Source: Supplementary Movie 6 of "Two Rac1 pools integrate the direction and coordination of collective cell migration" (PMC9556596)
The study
The authors image border cells, a group that migrates together in the fly egg chamber, in dissected egg chambers. They ask how actin and small GTPases act at two peripheral regions, protrusions and supracellular cables.

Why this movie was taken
It shows computed actin flow at a protrusion of wild-type border cells, without photo-activation. Flow was calculated by particle image velocimetry (PIV), probably from LifeAct-GFP (F-actin) as elsewhere in the paper; raw fluorescence is not shown. Left: PIV map; black arrows give flow direction, colour gives magnitude (bar 0 to 5, unit not printed, probably µm/min). Right: flow direction relative to cell motion, as cos(θ); the methods define negative as retrograde and positive as anterograde. The printed bar runs from 0 (blue) to -1 (red), so check colours against the black arrows. White arrows are authors' marks for the boundary between protrusion and cable flows. Single plane, one frame every 10 s, 0 to 190 s. No scale bar.

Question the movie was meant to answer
How do actin flows in the protrusion change over time, and how do they relate to cable flows at the boundary?

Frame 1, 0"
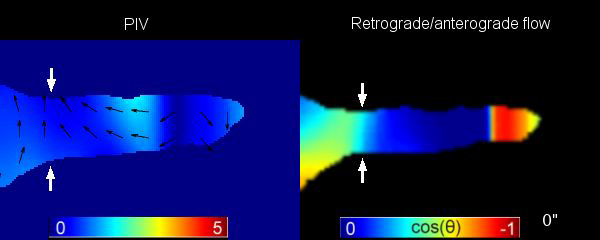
Border cells are a small cluster of follicle-derived cells that migrates between the nurse cells toward the oocyte. A leading cell sends out an actin-rich protrusion, while actomyosin is concentrated around the cluster's periphery [PMC7200163], where this study describes supracellular cables. In other motile systems such as growth cones, polymerization near the front and myosin contraction behind it both drive F-actin rearward [PMC3281045]. In this wild-type, unperturbed protrusion, the movie asks how that flow varies and how it meets cable flow at the base. Because these are computed vectors, they report net movement of the F-actin signal, not assembly or force directly.

At the start, the protrusion holds two opposed flows. F-actin along most of the shaft moves rearward toward the cell body, fastest in the distal half of the shaft at about 1.5 on the scale. The tip's actin moves slowly forward and sideways. Between them lies a nearly still zone from which the flows diverge, possibly a site of net assembly or stretching of the network. The arrows show that the direction map's low end means retrograde and its high end anterograde, contrary to the printed labels. Toward the marked boundary, the rearward flow slows and turns across the protrusion axis, joining transverse flow at the base, probably along the cable.

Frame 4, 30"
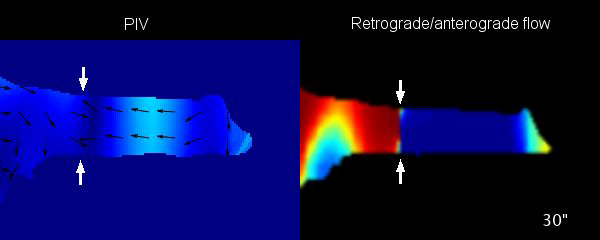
Protrusion and cable actin now flow into each other at the base. Through 10 s, F-actin behind the boundary still ran across the protrusion axis and partly rearward. By 20 s the actin just behind it had turned forward, and this persists at 30 s, so slow anterograde flow meets retrograde shaft flow at a sharp, nearly still boundary. That boundary had already been marked farther toward the tip by 10 s. Opposed flows imply that actin is compacting or disassembling there. Myosin contraction could draw it in from both sides: these maps cannot show that, but in another border cell recording from this study myosin-II is concentrated at the protrusion's neck. Slow forward drift of the cell could also contribute to the apparent anterograde flow.

Deeper in the base, direction is still changing, with a rearward patch at 20 s shrinking to one flank by 30 s. The shaft keeps its speed while its retrograde domain spreads distally. The tip's forward flow has given way to mainly sideways flow, even as its outline extends slightly. The opposition of flows near the tip was therefore short-lived, although rearward speed still rises from tip to shaft, so the network there is still being spread apart.

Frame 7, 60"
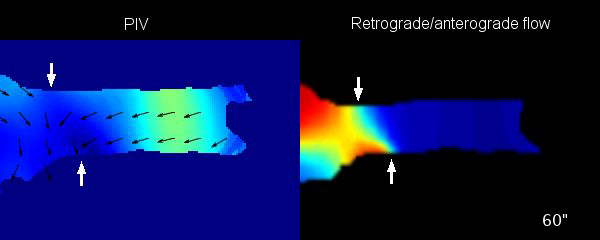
The protrusion's retrograde flow is strengthening and now reaches the tip, while its meeting with cable flow changes from head-on to oblique. Peak shaft speed rises from about 1.6 to 2.5 on the scale, mostly between 40 and 60 s, and the fast zone widens distally. The tip's sideways flow turns rearward by 60 s, and the middle of the front draws back between two corners that hold their place, so removal of actin there now outpaces assembly. Stronger myosin pull, slower assembly at the tip or weaker coupling to the surroundings could each contribute; the maps cannot separate them.

At the base, the sharp boundary holds through 40 s, then tilts: it stays nearly fixed on one flank and swings toward the cell body on the other. Actin just behind it loses most of its forward motion and runs across the protrusion axis, as the incoming shaft flow bends the same way. Retrograde actin therefore appears to gain ground on one flank and merge into transverse flow, probably along the cable. Speed still drops toward the junction, so some compaction or disassembly probably continues there.

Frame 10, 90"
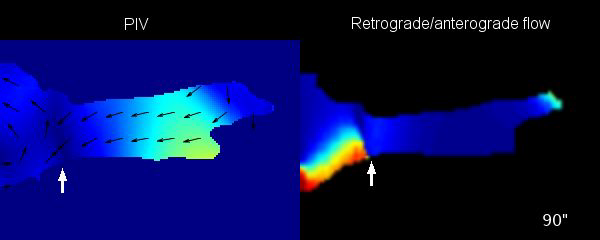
The head-on meeting of protrusion and cable actin breaks down on one side of the base. At 70 s cable actin still ran forward and across the axis. By 80 s the boundary had moved toward the cell body, and forward flow was confined to one flank, the only one where the authors still mark a boundary. By 90 s most basal actin moves slowly rearward, with a forward strip left on the marked flank. The arrows curve from this strip across the base and back, reversing the earlier transverse direction. The authors drop a mark where the two flows no longer converge, and here the flow away from the junction on that side fits their reading. Cable contraction may have shifted from one side to the other, though speeds are low enough for small cell movements to contribute. Shaft actin still slows almost to rest at the junction, so compaction or disassembly probably persists on its distal side.

In the shaft, retrograde flow holds its peak near 2.5 on one flank, where the fastest region moves to the distal edge, but slows to about 1.9 on the other. That slower flank extends a narrow tip with slow, mostly sideways flow, perhaps because assembly there outpaces rearward transport.

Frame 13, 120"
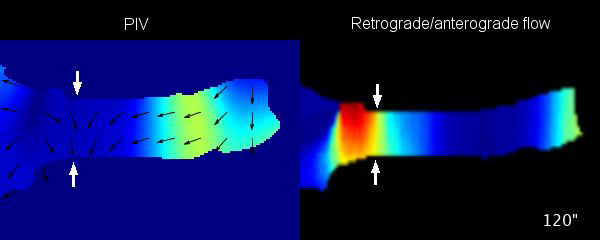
The protrusion and cable flows converge again across the whole base, so the one-sided breakdown at 90" was transient. By 100" the boundary spans the full width and has shifted distally, although cable actin behind it still runs mainly across the axis. At 110" that actin has turned partly anterograde and opposes the shaft flow most directly. By 120" its sideways component has reversed and shaft actin bends toward the same flank, so the streams meet obliquely and probably share a transverse exit. Deeper basal actin still moves rearward, leaving a slow diverging zone inside the base. Alternating cable contraction could explain these switches, although speeds near the boundary are close to zero.

Retrograde flow speeds up on the flank that had slowed, and peaks at about 2.8 in a band across the distal shaft by 120". This rise comes while basal flow is still opposed, so it did not need the opposition to fade first. Flow now slows farther from the boundary than before, suggesting that compaction or disassembly extends into the proximal shaft. The narrow tip broadens to fill the front. Its actin speeds up and drifts partly forward at 100", then runs sideways by 120", probably feeding this widening alongside new assembly.

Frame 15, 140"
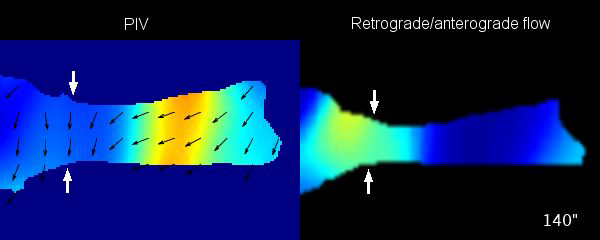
The oblique meeting at the base gives way to a shared transverse flow. By 130" cable actin behind the boundary has lost most of its forward motion, and by 140" it runs almost straight across the axis, continuous with the bending shaft flow. Basal speed climbs from near zero to about 1, and the deeper diverging zone fades. Cable contraction toward one flank could draw both streams that way. However, actin from base to tip shares this sideways component, and by 140" the neck's outline has moved the same way, so lateral drift of the whole protrusion probably contributes.

Retrograde flow meanwhile surges, its peak continuing up from about 2.8 to 3.2 at 130" and 3.6 at 140", the fastest so far. The tip's actin turns from sideways to obliquely rearward without clear tip advance, and one distal corner begins to draw back, so assembly there at most balances the faster removal. Stronger myosin pull or weaker anchorage could drive the surge. Because rearward motion still nearly vanishes at the junction, more actin must compact, disassemble or turn sideways there.

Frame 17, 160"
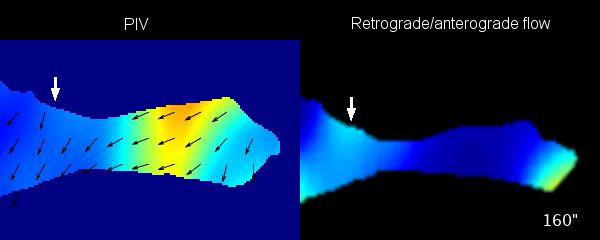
Retrograde flow now runs through the junction, so the protrusion's actin passes into the base rather than being stopped or turned fully aside there. Basal actin turns progressively from transverse to obliquely rearward over 20 s, at a speed near or slightly above 1. The authors' boundary marks move toward the cell body, and by 160" only one flank is marked. A drop in opposing cable pull, or stronger pull from deeper in the cell, could open this route. Speed still falls steeply from shaft to base, so some compaction or disassembly probably continues.

Meanwhile the neck of the protrusion tightens by roughly a tenth, mostly by one flank moving in, while the shaft beyond it stays broad. Contraction of actomyosin around the neck could do this, though the maps do not show myosin. The neck also shifts sideways as a whole, in the direction of the sideways flow, by about a fifth of its width. Lateral drift of the protrusion therefore explains at least part of that flow.

The surge crests at 3.6 to 3.7 at 150", then its fastest zone shrinks to one flank. The distal corner on that flank retracts, while the opposite flank expands as tip actin there turns sideways and, at its corner, perhaps slightly forward. Local assembly may favour that side.

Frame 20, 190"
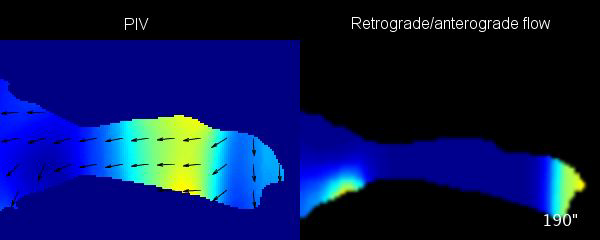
The protrusion's retrograde flow straightens and takes over the junction, so by 180" actin moves rearward from the distal shaft into most of the base. The authors' boundary marks are gone from 170", which in their scheme means that the two flows no longer converge. The opposing cable flow has faded here, but the base is not a faster outlet. Basal speed near the junction falls from about 1 to 0.5 or less, so actin arriving from the shaft must still compact or disassemble on the way. Only at 190" is deeper basal actin slightly faster than actin at the junction, a weak sign of the networks parting. At 190" a nearly still patch on one basal flank turns transverse to slightly forward. Cable flow may be returning there, though one frame at such low speed is weak evidence.

The surge eases from about 3.5 to 3, perhaps because myosin pull relaxes. The shaft also loses its sideways component as the neck, still narrow, stops moving sideways, which fits the end of a lateral drift. Tip actin still runs sideways, now across the whole front, with a sharper transition to rearward flow. One distal corner keeps retracting and the opposite one advances, with little net extension. The front is therefore swinging or being remodelled by local assembly while the neck stays put.

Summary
In border cells, F-actin in the leading protrusion flows toward the cell body, where it meets flow at the base, probably in the supracellular cable. Retrograde flow persisted in the shaft throughout, while its speed and its meeting with basal flow changed within tens of seconds. At 0", shaft actin moved rearward at about 1.5 on the scale and basal actin ran across the axis. Anterograde basal flow met it head-on from 20" to 40", turned oblique by 60" as shaft speed reached 2.5, and broke down on one side by 90". The flows converged again across the base from 100" to 120", most directly at 110". Retrograde flow then climbed from 110", reaching 2.8 at 120" and 3.6 to 3.7 at 140" to 150", as basal flow turned transverse, and passed through the junction from 160" to 180". It eased to about 3 by 190". During the surge the neck narrowed and drifted sideways. Speed always fell steeply toward the base, so actin probably compacts, disassembles or leaves the imaged plane there. Tip actin often moved sideways. The tip advanced mainly from 70" to 110", through a narrow extension on one flank.

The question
The movie answers this partly. Protrusion flow is persistently retrograde but variable in speed, strongest at 140" to 150". Its relation to cable flow is not fixed: the two meet head-on (20" to 40"), converge obliquely or nearly head-on (60", 110" to 120"), share a transverse flow (0", 140"), or give way to retrograde flow across most of the base (180" to 190"). The boundary shifts along the base and is no longer marked from 170"; the authors remove their marks when the flows separate. What the maps show then is flow in the same direction, not two streams pulling clearly apart. This suggests shifting dominance between the two networks. It does not show cause, because the maps lack myosin, force and raw actin, basal speeds are often near zero, lateral drift adds to the sideways flow from 130" to 170", and this is one protrusion over 190 s. The direction scale also had to be read from the arrows.

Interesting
First, the retrograde surge began at 110" to 120", while basal flow still opposed it, and continued as that flow turned transverse. Loss of cable opposition is therefore unlikely to have started it, though it may have let it grow. In a companion wild-type recording with labelled myosin (Supplementary Movie 1), myosin-II stays concentrated at the neck while shaft flow falls to about 0.3 and later rises above 3. The amount of neck myosin alone may thus not set shaft speed. Confidence is low, from two recordings. Imaging LifeAct with myosin light chain in many protrusions, and cutting the cable by laser, would test this.

Second, actin slows sharply in the proximal shaft, even when directions match. This may mark a disassembly or compaction zone; in growth cones, rearward-moving actin both converges and is disassembled on the way [PMC3281045]. Anchorage is another possibility, since in spreading cells new adhesions trigger a switch from fast to slow flow [PMC2535565]. The slowing is clear; its cause is uncertain. Flow divergence combined with F-actin intensity, photoactivated actin decay and cofilin depletion could separate these, with volumetric imaging to check for flow out of plane.

Third, tip actin repeatedly moves sideways while the shaft flows rearward (30", 120", 190"), suggesting a separate steering or remodelling network. At 180" to 190" it does so while the neck holds still, so drift of the whole protrusion cannot explain it, but swinging of the tip could. Confidence is moderate for the pattern and low for its function. A membrane marker to subtract tip motion, and local Rac photo-activation on one side, would test this.

